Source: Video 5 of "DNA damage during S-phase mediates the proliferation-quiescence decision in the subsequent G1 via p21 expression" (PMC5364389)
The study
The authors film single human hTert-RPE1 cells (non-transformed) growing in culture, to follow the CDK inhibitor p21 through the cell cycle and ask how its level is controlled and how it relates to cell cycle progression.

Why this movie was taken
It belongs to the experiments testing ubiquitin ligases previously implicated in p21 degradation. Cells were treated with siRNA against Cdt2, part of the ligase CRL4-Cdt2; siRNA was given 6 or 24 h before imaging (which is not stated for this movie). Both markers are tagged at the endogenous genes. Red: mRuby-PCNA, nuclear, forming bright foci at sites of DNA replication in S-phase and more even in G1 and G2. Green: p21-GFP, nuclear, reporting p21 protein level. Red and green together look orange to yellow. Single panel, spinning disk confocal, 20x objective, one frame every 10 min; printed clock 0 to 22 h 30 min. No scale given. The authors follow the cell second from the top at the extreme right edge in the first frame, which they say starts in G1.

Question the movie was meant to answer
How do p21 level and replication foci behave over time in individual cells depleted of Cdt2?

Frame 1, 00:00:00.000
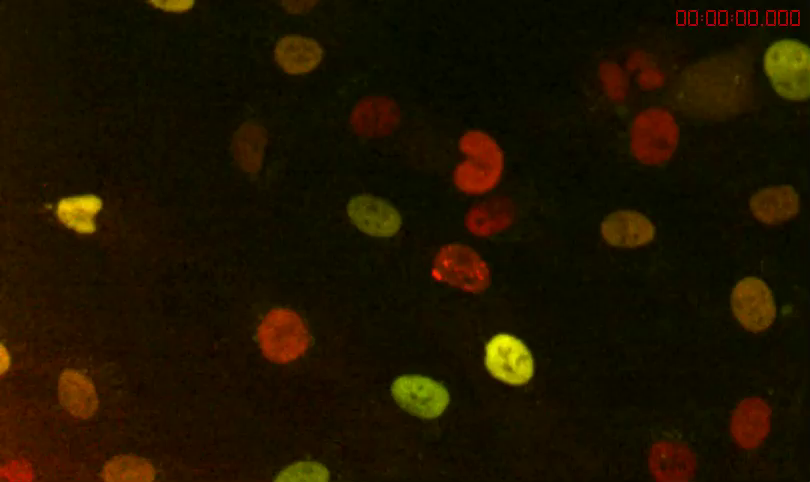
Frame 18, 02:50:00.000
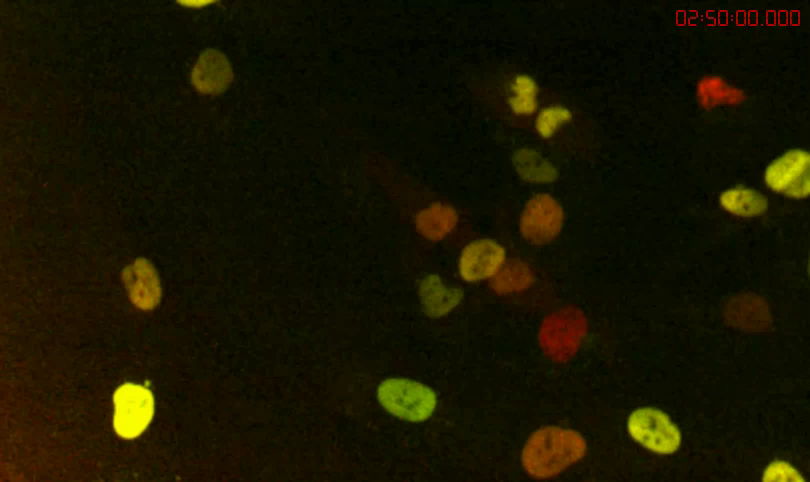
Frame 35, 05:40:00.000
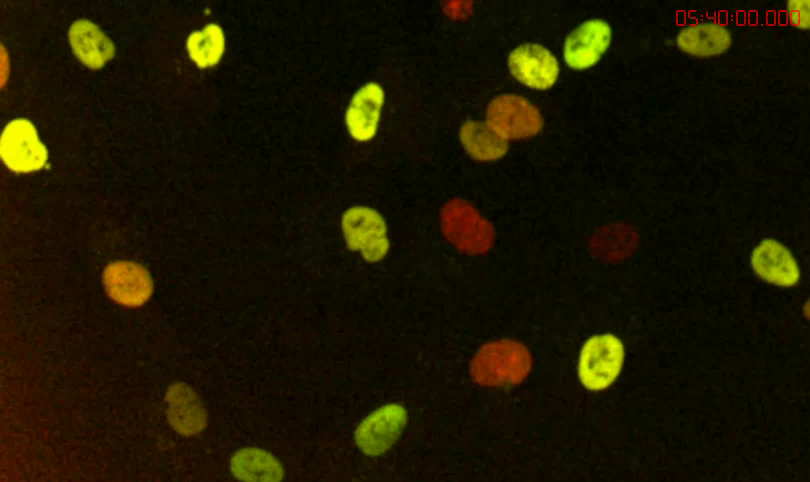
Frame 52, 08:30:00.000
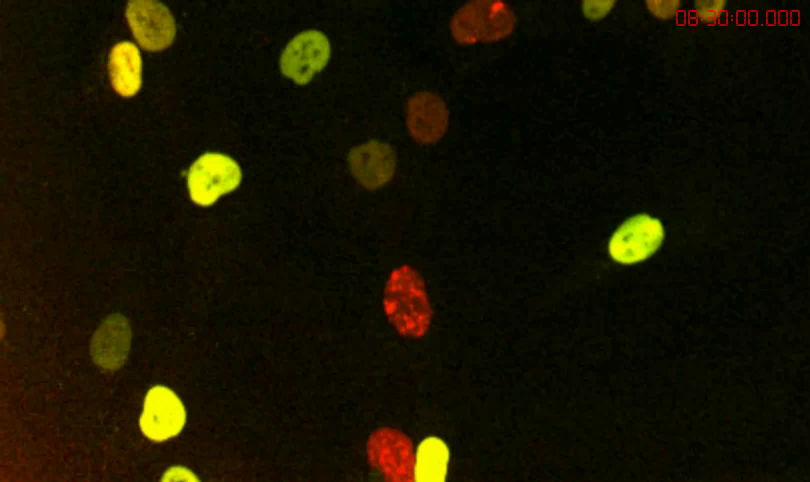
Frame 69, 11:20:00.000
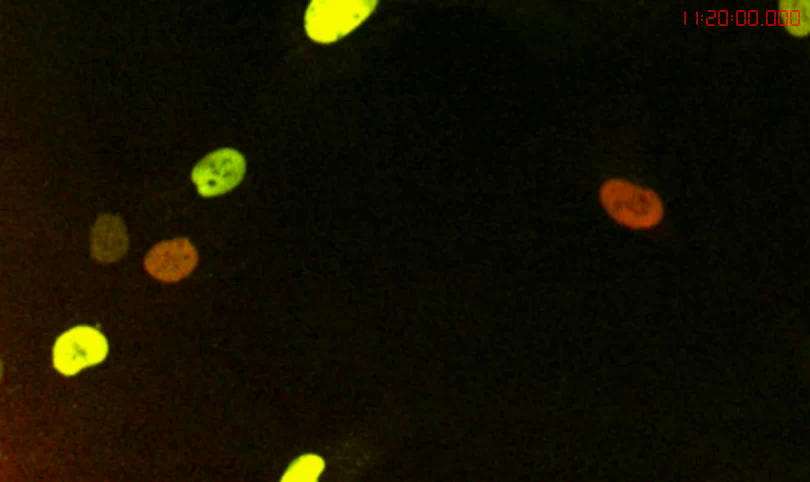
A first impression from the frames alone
Replication foci vanish as p21 returns, then reappear as p21 falls in the same nucleus. Seen: coarse PCNA foci with little p21 at about 04:00-04:30; nearly even PCNA and a more than doubled p21/PCNA ratio by 05:40; foci back at 06:20-06:40 as the ratio drops from about 0.5 to 0.33. Known: p21 inhibits cyclin-CDK and binds PCNA through its PIP box, and CRL4-Cdt2 destroys p21 bound to loaded PCNA. Inference: without enough Cdt2, p21 may build up within S phase, interrupt replication and be cleared again by another route, giving a stop-start S phase. A second origin-firing round driven by stabilised Cdt1 would look similar. The order alone does not show whether p21 stops replication or paused replication lets p21 rise.

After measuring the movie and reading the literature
Replication spots vanish and return, opposite to p21
In one nucleus lacking Cdt2, DNA-replication spots faded while the brake protein p21 rose and came back as p21 fell, with no division in between; the paper already reports this alternation for this same movie.

First, what is missing: there is no EdU, DNA content or z-stack for this cell, so its cause and mechanism are untested.

In one nucleus in a Cdt2-depleted culture, bright PCNA foci disappear, p21 accumulates, then p21 declines and foci return, without a division. This is real. I followed it from frame 25, just after it enters at the bottom, to frame 41, when the top edge cuts it. Area and mean PCNA stay nearly constant. The foci index falls from 0.88 to about 0.2-0.35 and returns to 0.75-0.87. The p21/PCNA ratio rises from 0.21 to 0.53 at frame 35 and drops to 0.32 by frame 40.

Artefact is unlikely. Edge sharpness stays flat, a nearby nucleus shows foci while this one is even, and a shared 10-20% brightening near frames 33-35 is too small. A plane effect on a few foci remains possible.

The same test finds it in 1 of 41 tracks here. In an unperturbed and a DMSO movie it gave 48 hits in 719 tracks; all were viewed and none was genuine. Controls show only the first half: foci vanish at S exit, p21 may rise, then the cell divides. So this nucleus may have paused within S, or left S and begun another round. The paper's DNA histogram shows late-S and G2 accumulation without a clear peak above 4n, and other non-transformed lines did not re-replicate after Cdt2 loss. I favour interrupted S, about 60%, over re-replication, about 30%.

Timing separates the halves. Foci begin to fade before p21 clearly rises, whereas p21 falls for about half an hour before foci return. The onset therefore does not show that p21 stops replication; the recovery fits p21 release. Against a strict rule, track 10 gained p21 while keeping weak PCNA texture, and p21 pulses alone were also detected in controls.

The finding is not new. The paper reports 'anti-correlated cycles of p21-GFP expression with mRuby-PCNA foci', suggestive of interrupted replication, and cites this movie. The legend says the same, Supplementary Fig. 6d shows another nucleus, p21 co-depletion abolishes the interruption, and Supplementary Fig. 7e simulates this very sequence. The discussion also raises re-replication. The first reader rediscovered, in a second and visually clearer nucleus, what the movie was published to show.

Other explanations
1) S exit into G2, then a second round (re-replication or re-entry), about 30%. For: the first half looks like normal S-to-G2 exit in controls, where foci vanish and p21 often rises before mitosis; Cdt2 loss is known to cause re-replication. Against: the paper's DNA-content plot shows late-S/G2 accumulation with no clear peak above 4n, and other non-transformed lines did not re-replicate. DNA content of this cell is unknown.
2) Normal change of focus pattern within S, about 5%. Against: p21 rises 2.5-fold, and 0 of 48 control hits match.
3) Focus, plane or display artefact, about 3%. Against: stable sharpness, focal neighbour, ratio change. A z-stack would be needed to exclude it.
4) Tracking error between cells, about 2%. Against: continuous position, area, PCNA and shape.
5) Field-wide disturbance: tracks 10 and 63 also peak at frames 33-36 and several neighbours brighten slightly, but track 40 hardly changes. At most a minor contribution.

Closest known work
Nearest: PMC5364389 (source, opened): same movie, same alternation, same interpretation, and a simulation of the same sequence. What is left as new is only a second nucleus with brighter foci and its 10-min timing.
PMC8871960 (opened): review; Cdt1, Set8 and p21 stabilised after Cdt2 loss, with re-replication; no live p21/PCNA cycles in the passages read.
PMC4171607 (opened): Cdt2 loss gives re-replication in cancer lines but not in the non-transformed lines tested (RPE1 not in the table passage read); DNA content after 72 h, not live imaging.
PMC5087680 (abstract only): re-replication after CRL4-Cdt2 down-regulation.
Kim et al. (reference 38 of the source) is known here only through the source's discussion.

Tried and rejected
Correction: my first version gave 46 control hits with 28 viewed; the list in a check holds 48, and all have now been viewed. They were post-mitotic texture, S to G2 to mitosis, high-p21 nuclei, overlaps or swaps.
Least clean control: track 293 of the unperturbed movie, where p21 falls from 36 to 9 as PCNA takes on a coarse ring-like texture. Its earlier 'foci' are blur at the image edge, and its second p21 pulse is overlap with another nucleus at frame 90. It shows p21 falling as PCNA pattern sharpens, as at normal S entry, but no loss and return of bright foci.
Track 10 looked like a second case, but its first 'foci' are the texture of a newly divided nucleus. In it p21 also rose from 2 to 33 while weak S-like texture was present, so p21 at this level does not always erase PCNA texture. Track 8 has a swap at frames 22-24. Track 44's pulse is contaminated by overlap with the focal nucleus. Track 147 shows one patterned phase between two p21-high phases, not two bright-foci phases. Track 88 is probably another S-phase nucleus, so the focal cell was not followed past frame 41.
The p21-only pulse detector also fired often in the unperturbed movie (26 raw detections including duplicates, divisions and swaps, against 11 in the main movie), so p21 pulses alone are not evidence of a Cdt2 effect.

